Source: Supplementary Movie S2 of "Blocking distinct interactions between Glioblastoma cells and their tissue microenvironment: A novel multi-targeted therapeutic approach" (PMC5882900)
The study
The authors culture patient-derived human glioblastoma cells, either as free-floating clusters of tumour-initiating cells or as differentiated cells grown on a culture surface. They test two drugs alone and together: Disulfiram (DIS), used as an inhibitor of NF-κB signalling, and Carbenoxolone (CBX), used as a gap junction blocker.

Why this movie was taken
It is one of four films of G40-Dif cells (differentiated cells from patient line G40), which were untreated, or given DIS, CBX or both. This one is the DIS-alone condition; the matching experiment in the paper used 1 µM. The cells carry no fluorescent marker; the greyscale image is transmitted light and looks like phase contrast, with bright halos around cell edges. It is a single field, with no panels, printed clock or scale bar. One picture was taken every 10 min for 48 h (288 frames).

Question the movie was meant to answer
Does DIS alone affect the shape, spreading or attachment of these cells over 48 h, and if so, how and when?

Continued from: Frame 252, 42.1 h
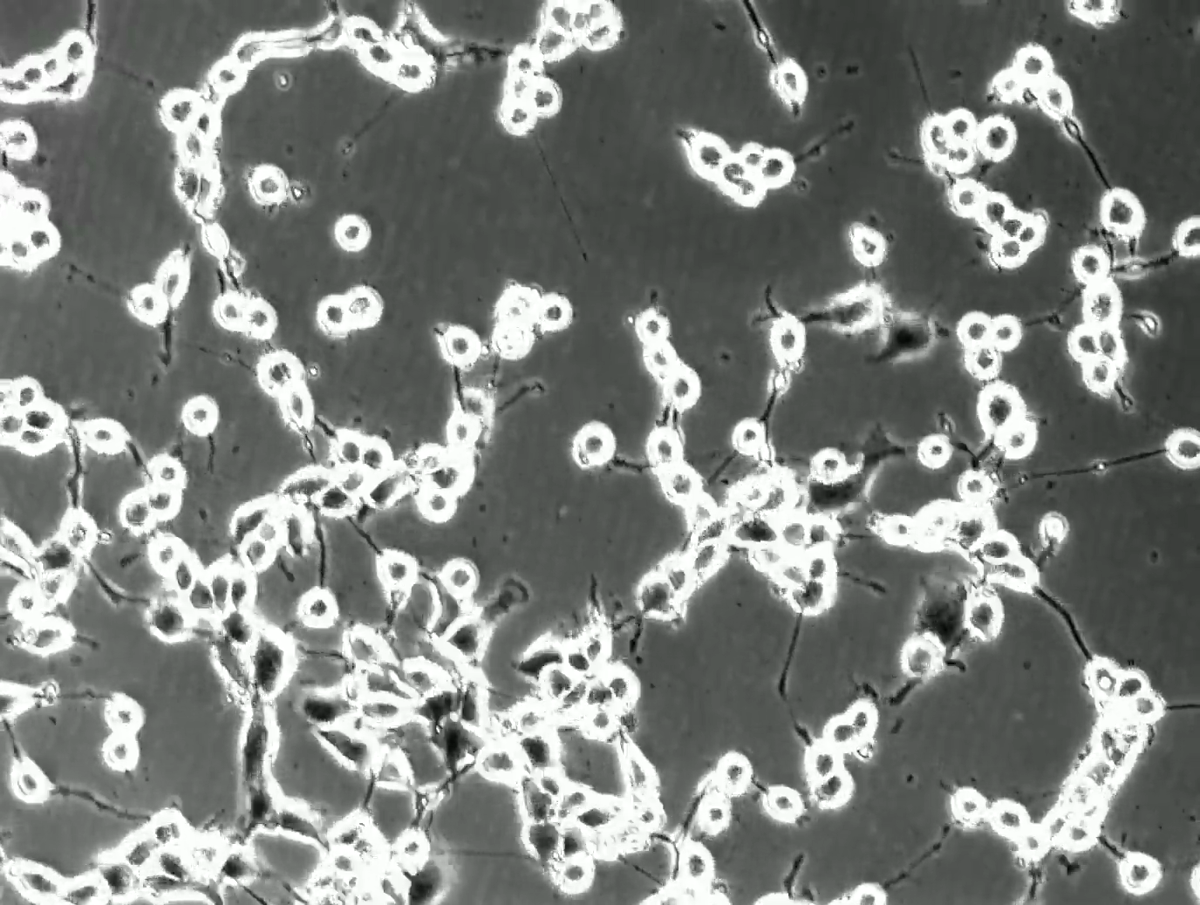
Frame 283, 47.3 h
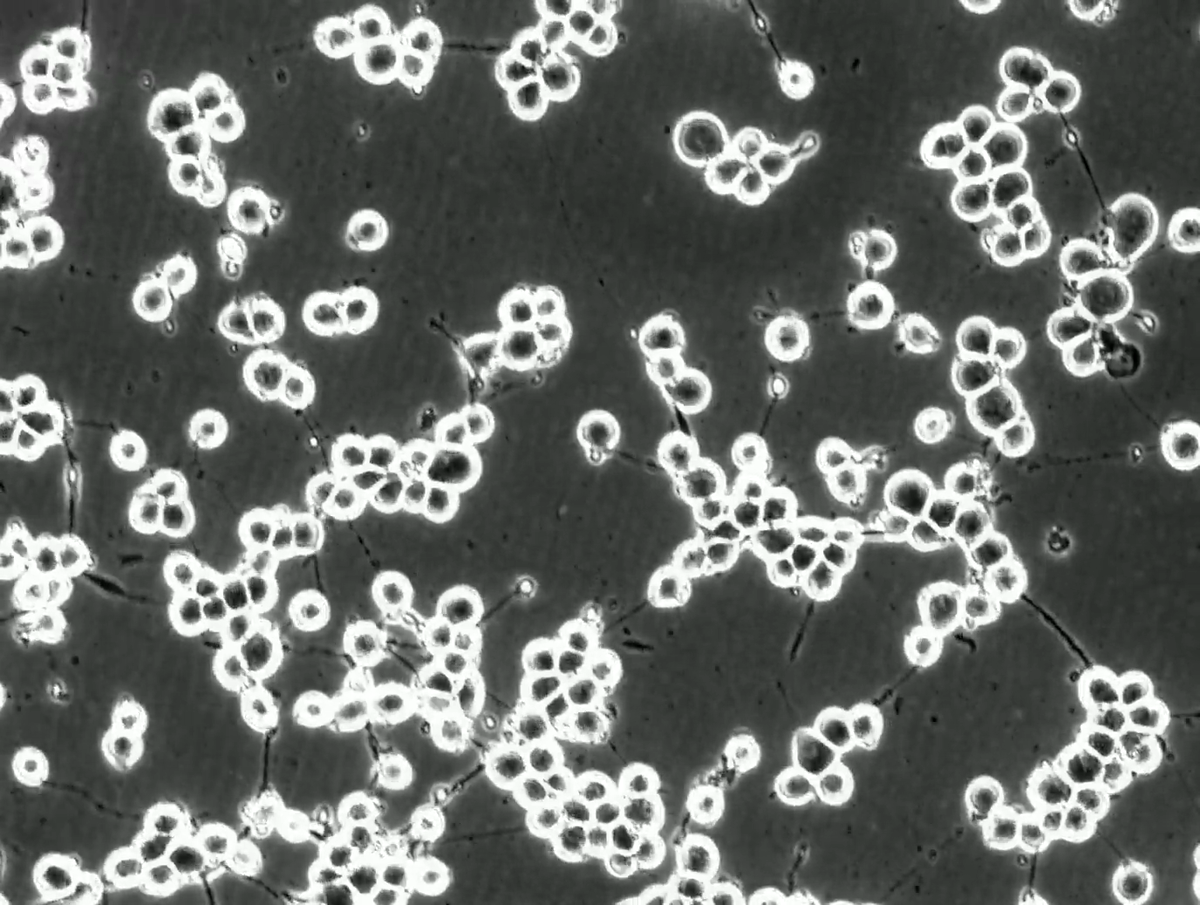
The cells complete their retreat from the substrate, then many start to swell, which suggests they are failing rather than just letting go. The broad cell at the right, my last clear example of flat spreading, rounds between 43.0 and 43.8 h, and the lower-left layer becomes beaded clumps by about 44.6 h. The upper-left arc of cells breaks into separate groups, but most clusters hold together and dark retraction fibres still tether some bodies, so attachment is residual rather than absent.

Covered ground is smallest, about 36% of the field, at 45.5 h. From then scattered cells, first and most obviously in the upper-right clusters, balloon, one of them to about one and a half times its diameter in two hours, and covered ground rises again to about 43% by 47.3 h with no cell spreading. Interiors turn grey, although the whole image dims between 45.5 and 46.5 h, so the widening is the firmer evidence. It suggests failing ion pumps or leaky membranes letting water in, as in necrosis or late apoptosis. One cell there turns dark and loses its halo between 46.2 and 46.7 h, probably by lysis.

The untreated cells neither round nor swell, so this strengthens the case for late toxicity; a viability dye would show which cells have died.

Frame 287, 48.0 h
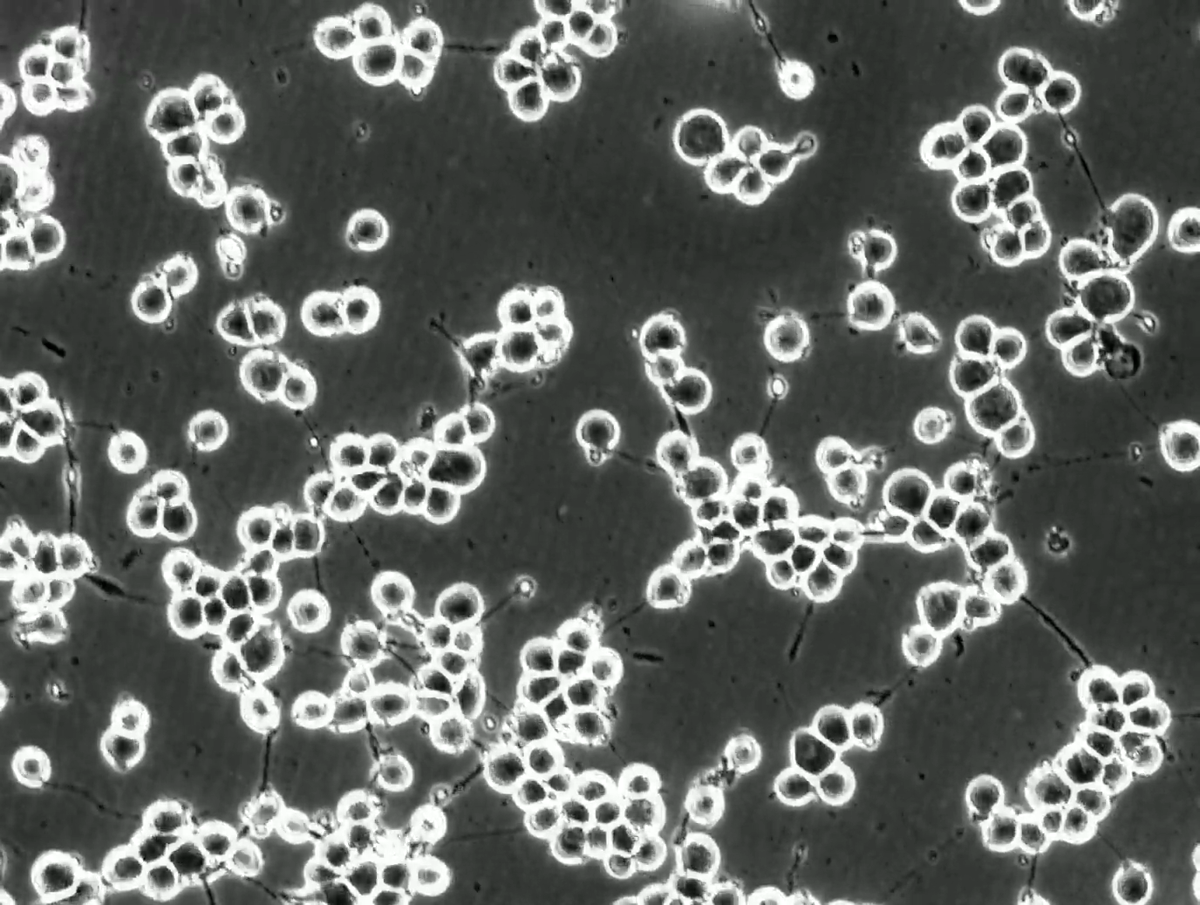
The cells are almost motionless in this last 40 min, but swelling now spreads to much of the culture. None respreads or puts out a new process, so actin-driven protrusion appears to have stopped, in contrast to the recovery within an hour or so at 13 h. In many cells that had stayed bright, including those in the lower clusters, the halo thins and the interior turns grey; the fully bright area falls by more than half while the empty ground keeps its brightness, so this is a change in the cells. Phase-bright spheres that dim as they round out are taking up water and diluting their contents, as expected when ion regulation fails or membranes leak. The lower cell of an isolated pair at the lower left shows it clearly. The dark cell at the upper right stays without a halo, supporting lysis. Clusters and tethering fibres persist, which needs only residual adhesion, not living motility.

Under DIS, then, these cells adhered, migrated and probably divided for over a day, contracted and slowed from about 28 h, rounded almost completely by 44 h, then swelled from about 45.5 h. Untreated cells are still spread and moving at 48 h, so delayed DIS toxicity is the likeliest cause, but nothing here ties it to NF-κB.

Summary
These glioblastoma cells keep their shape by balancing actin-driven protrusion and substrate adhesion against actomyosin contraction, as adherent cells generally do. For the first day under DIS they stay polarised and motile, linking into short-lived networks. Cells in the crowded lower left shorten at about 13 h without losing covered ground and lengthen again within an hour or so. Most cells that round between 16 and 22 h respread, many probably after division, but two stay round for about seven and nine hours. By 27 h the population covers about two thirds of the field, as untreated cells do.

From about 28 h contraction begins to win and movement slows. Cells gather into cords by 30 h, and beads and spheres replace many spindles by 37 h. The crowded lower-left layer gives way steadily from about 39.5 h, and nearly all cells are round by about 44 h, tethered by retraction fibres. From 45.5 h scattered cells swell, and by 48 h many have; at least one probably lyses. Respreading has stopped, suggesting that the cells fail after losing broad adhesion.

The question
With the companion films, the answer is probably yes: DIS alone rounds these cells, but only after a day. Shape, spreading and attachment are maintained until about 27 h; covered ground stops rising near 28 h at about 69% of the field, falls to 58% by 37.1 h and to 36% at 45.5 h, and rounded, cohesive clusters remain at 48.0 h. Some cells stay tethered, so rounding is nearly complete but detachment is not. Retraction under continuing tension is the likely route, though neither adhesions nor myosin were visible.

Untreated and CBX cells stay spread and mobile for 48 h and grow denser, to about 80% cover or more, so crowding and general culture failure are poor explanations. Cells given both drugs are mostly round within about 6-9 h. Each condition is one field of one cell line, so a fault in a single well is not fully excluded, and NF-κB involvement is untested.

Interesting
First, the DIS effect is delayed. Cells spread as well as untreated ones for a day, then slow and retract together. In other cancer cells the copper complex of disulfiram's metabolite is slow-acting and long-lasting (PMC5027600), so accumulating damage is a plausible guess, as is the turnover of a survival or adhesion protein. Copper chelation, and DIS washout or fresh medium at 20, 28 and 38 h with ATP and traction-force measurements, would find the cause and the point of no return.

Second, the only cells seen to stay round for more than three hours before 28 h are in this film and not in the untreated or CBX films. Disulfiram lowers the mitotic kinase PLK1 in other glioblastoma cells (PMC3717961), so delayed mitosis is possible, but this rests on two cells. A chromatin marker and many more fields would test it.

Third, cells stay pressed together after losing spread contact, then balloon. Cell-cell adhesion may outlast integrin adhesion, or crowding and fibres may hold them in place; gentle shear, calcium removal and staining for cadherins and focal adhesions would separate these. I am confident of the swelling but not of the death pathway: propidium iodide, a caspase reporter and caspase inhibition during imaging would help.

